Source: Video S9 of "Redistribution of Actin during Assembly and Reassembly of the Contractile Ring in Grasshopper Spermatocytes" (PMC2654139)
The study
The authors use micromanipulation and live imaging of flattened, dividing spermatocytes in primary culture from the grasshopper Melanopus femurrubrum to ask how actin reaches and leaves the contractile ring during cytokinesis.

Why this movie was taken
It is a small cropped region of one dividing cell, filmed at the midplane during furrow ingression, chosen to follow a single actin filament or cable. The cell was microinjected with trace amounts of Alexa 488-phalloidin (green, labels actin filaments) and Qdot 655-phalloidin (red, photostable speckles that serve as reference points on the filaments). An arrow drawn by the authors marks two Qdots on one filament or cable. The cleavage furrow is on the left side. Spindle microtubules are not labelled; mitochondria associated with them also fluoresce green by themselves, and may or may not lie in this crop. Single panel, 15 frames; frame interval and scale are not given for the file and no clock is printed.

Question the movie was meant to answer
How, if at all, does an individual actin filament near the furrow move relative to it, and does the spacing between its speckles change?

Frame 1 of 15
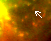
This spermatocyte is dividing in two, and its contractile ring has already gathered a dense mass of actin at the cleavage furrow. Both phalloidin labels are so intense there that the signal saturates and single filaments cannot be resolved. In animal cells generally, myosin II pulls on actin filaments in the ring and draws the membrane inward, while the ring's actin is assembled locally, delivered from elsewhere, or both, and is shed as the ring shrinks.

Away from the furrow, the cytoplasm or cortex at this midplane holds a much sparser actin population. Alexa 488-phalloidin gives only a diffuse haze here, with no clearly traceable cable, and Qdot 655-phalloidin appears as scattered speckles, some in close pairs. The authors' arrow points to a faint, slightly elongated Qdot signal, where two speckles are said to share one filament or cable; I cannot separate them confidently in this frame.

Those speckles act as fixed marks on the filament. If both travel together toward the furrow, the filament is probably being transported; if their spacing changes, it may be stretching, bending, tilting out of focus or sliding within a bundle. Phalloidin also stabilizes actin, so turnover may be underreported. One frame shows the distribution, but not yet any movement.

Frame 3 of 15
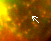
A group of Qdot-marked actin is moving toward the furrow together, probably as one filament or cable. The dim signal ahead of the arrow tip shifts only slightly at first, then jumps furrow-ward and sideways, and the authors' arrow keeps the same position beside it. Two brighter Qdots nearer the furrow, which looked like a separate close pair, make nearly the same shift in both steps. All three lie on one oblique row, with a fainter speckle now visible between them, and the row's end-to-end length is unchanged while it moves by about a third of that length, mostly along its own axis.

Drift of the whole cell or a uniform cortical flow is a poor explanation, because speckles beside the ring move several times less and the close pair behind the arrow hardly moves. Pulling by a motor or transport along unlabelled microtubules is possible, but one large step cannot decide between them.

A faint Alexa 488-phalloidin ridge follows the row in this frame, which supports a shared cable. Next to the furrow, a short streak also seems to join two other Qdots. The dense furrow actin shows no clear ingression over this interval.

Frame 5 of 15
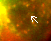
The row of Qdot-marked actin keeps moving toward the contractile ring, more slowly than in its earlier jump, while a close pair of Qdots just beyond the arrow stays almost fixed. The dim signal marked by the arrow dims further but edges closer to the furrow. The brighter Qdot at the row's ring-side end first slips sideways, then moves clearly furrow-ward.

These two signals and two fainter ones between them hold their order on one diagonal line, and its length changes by only about 2%. They probably sit on one cable sliding along its own length; a faint Alexa 488-phalloidin ridge lies along the row, although it is too weak to trace as an unbroken line. Motor pulling or microtubule-associated transport could produce this. Local flow remains possible, but it would have to spare the neighbouring pair.

The streak beside the furrow fades while its two Qdots persist nearly equally spaced, so bleaching or defocus is likelier than disassembly. The four Qdots give a usable spacing, though which two the authors meant is uncertain.

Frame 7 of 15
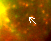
Transport of the marked actin toward the contractile ring slows almost to a stop. The row moves a little along its own axis in the first step, when its four Qdots stand out as one straight line, and clearly less in the second. Its ring-side Qdot dims sharply, probably by blinking or defocus, since the rest of the row stays in order. An early burst followed by slowing would suit intermittent motor pulling or growing resistance better than steady flow, though a few small steps cannot exclude random excursions.

A second actin structure now moves in a different direction. In the close pair beside the arrow, one Qdot stays nearly in place, while its partner appears to leave: a signal lies partway along in the middle frame and at the arrowhead in this one. That path runs mostly sideways, not toward the furrow. A different speckle appearing there remains possible, but the intermediate position favours real movement. The pair's gap more than doubles, far more than a single filament can stretch, so the two probably ride separate filaments, or one that swung or bent.

The dense furrow actin shows no clear ingression.

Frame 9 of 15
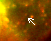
The marked row stalls: the actin almost stops moving along its own axis toward the contractile ring. The dim Qdot at its outer end makes two small furrow-ward shifts, only slightly larger than those of some speckles beside the ring, and the authors' arrow advances with it. The Qdots nearer the furrow stay almost in place, as does the Qdot beside the arrowhead.

The small narrowing between the dim Qdot and the others is within the uncertainty of locating such faint signals, so the row can still be one stiff filament or cable; actin filaments barely stretch or compress along their length. In the middle frame the inner speckle of the row brightens strongly and lines up with the others, then dims without clearly moving. That is probably Qdot blinking or a brief return to focus, and it strengthens the case for a shared cable. The stall could mean that a motor let go, or that the actin became tethered.

The arrowhead Qdot's steadiness shows that its earlier sideways run has stopped. Outlying speckles shift in mixed directions, one moving sideways, which fits local pulling or loose tethering better than uniform flow. The furrow shows no clear ingression.

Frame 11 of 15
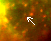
Furrow-ward movement has become more widespread, so the cell is no longer shifting just a few actin structures. The dim Qdot at the outer end of the marked row creeps a little closer to the contractile ring, and several outlying speckles also drift that way. A protruding part of the ring's dense actin recedes in the same direction, so the marked actin gains little on the ring and much of this shift may be whole-cell or stage movement.

That cannot explain everything. The Qdot beside the arrowhead, steady earlier, now moves mostly sideways, while the row's ring-side Qdots shift slightly the opposite way, tilting the row by a few degrees with little change in its length. Such divergence suggests local pulling, or swinging of loosely tethered filaments, rather than one rigid network sliding.

The arrow now lies near both the dim signal and the arrowhead Qdot, but it has kept its distance from the dim one throughout and not from the other. The dim Qdot is therefore probably one of the marked pair, and the arrowhead Qdot probably rides another filament. The gap between those two shrinks, then recovers, and no visible cable links them.

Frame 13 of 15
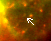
The marked row now hardly moves, and what furrow-ward motion remains in the cell's actin is largely shared. The dim Qdot and several outlying speckles move toward the contractile ring by similar small amounts, and the ring's dense edge recedes about as far. So the filaments gain little ground on the ring, and whole-cell or stage drift, or the ring drawing its surroundings along, explains this better than selective transport. The row keeps its length and tilt, as one stiff cable would.

The Qdot beside the arrowhead reverses its recent sideways excursion and swings partway back, while the authors' arrow stays with the dim Qdot. A back-and-forth path suits a loosely tethered filament on local swings better than steady pulling. Its independence from the row again suggests a separate filament, and no cable visibly joins the two.

Near the ring, two Qdot signals merge into a persistent oblique streak, probably actin filaments aligned or bundled there. Two outlying speckles vanish within one step, so blinking or defocus is likelier than disassembly.

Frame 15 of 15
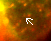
Selective movement toward the contractile ring appears again, but in the actin beside the marked row rather than in the row itself. The Qdot beside the arrowhead stays nearly put in the first step, then shifts clearly furrow-ward in the second. Two bright outlying Qdots hold nearly still in that second step and the ring's dense edge does not recede, so whole-cell drift cannot explain this shift. Intermittent pulling by a motor or transport along unlabelled microtubules is possible.

The dim Qdot barely moves and the arrow stays with it, so the gap to the arrowhead Qdot narrows by more than a quarter. A single straight filament could not shorten like that, so the two probably ride separate filaments. The moving signal also broadens before it shifts, so two unresolved Qdots, one then fading, could exaggerate the jump. Meanwhile an inner Qdot of the row brightens, and the four-Qdot row is clear again at nearly its original length.

Near the ring, two other Qdots appear joined by an oblique streak, probably a short cable. Overall, the marked actin neared the furrow mostly in one early burst and then slowed, without lasting stretch or a resolved force source.

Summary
In dividing animal cells, the contractile ring concentrates actin, and myosin pulling on that actin draws the furrow inward. In this spermatocyte the ring is already densely labelled in frame 1, with sparse Qdot-marked filaments in the neighbouring actin.

The dim Qdot beside the arrow, two Qdots closer to the ring and a fainter one between them form an oblique row, probably one filament or cable. The arrow keeps a nearly fixed distance from the dim Qdot throughout. Between frames 1 and 5 the row moves mainly along its own axis toward the furrow by nearly half its own length, with more than half of that advance between frames 2 and 3. It passes a close pair of Qdots that barely moves. The row slows through frame 7, then gains little on the ring through frame 15. The row's Qdots change brightness, one inner Qdot nearly fading at times, but they keep their order.

Meanwhile several outlying speckles and the ring's dense edge creep the same way by similar amounts, suggesting cell drift or bulk movement. One Qdot of the close pair appears to leave its partner between frames 5 and 7, moving mostly sideways, then swings back and forth beside the arrowhead and jumps furrow-ward in frame 15. It probably rides another filament. Furrow ingression itself is not measurable here, and no clock gives speeds.

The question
Largely answered. The marked actin moves toward the furrow, beyond the shared drift, mainly in frames 1 to 7; frames 1, 3 and 5 show this best. The distance between the row's ends varies by about 3% (standard deviation) over all 15 frames, with no trend, while the row tilts by a few degrees. Its two ring-side Qdots are about 10% closer together after frame 5, near the limit of locating such faint signals. That fits a filament or cable carried as a unit without lasting stretch. A faint Alexa 488-phalloidin ridge follows the row as it moves, which supports a shared cable, though it is too weak in single frames to trace as an unbroken line. Two limits remain: the ring-side Qdot is dim in frames 6 to 8, so its identity there rests on spacing, and I cannot be certain which two Qdots the authors meant, although the dim one is probably included.

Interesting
1. The row moves nearly end-on in frames 1 to 5, mostly in one burst, while a neighbouring pair stays behind. This could mean sliding along a track, such as a microtubule, or pulling from the ring-side end. Fairly sure of the motion, unsure of the cause. Label microtubules in the same cell, then sever them locally or inhibit myosin II.

2. The row gains little on the ring after about frame 7, when its ring-side end has come close to the dense actin. It may have become tethered to a network linked to the ring, or lost its motor. Fairly sure of the slowing, with low confidence in either explanation. Faster imaging with timestamps and laser cutting between row and ring would test for tension.

3. Short oblique streaks joining Qdots near the ring, clearest in frames 12 to 15, lie roughly parallel to the row. Actin may be aligned by shared tracks, by tension or by flow before joining the ring, although chance pairing is possible; in the C. elegans zygote, compressive cortical flow aligns filaments at the furrow [PMC5117871]. Low to moderate confidence. Measure filament orientation across many cells by polarized fluorescence, with and without microtubules.

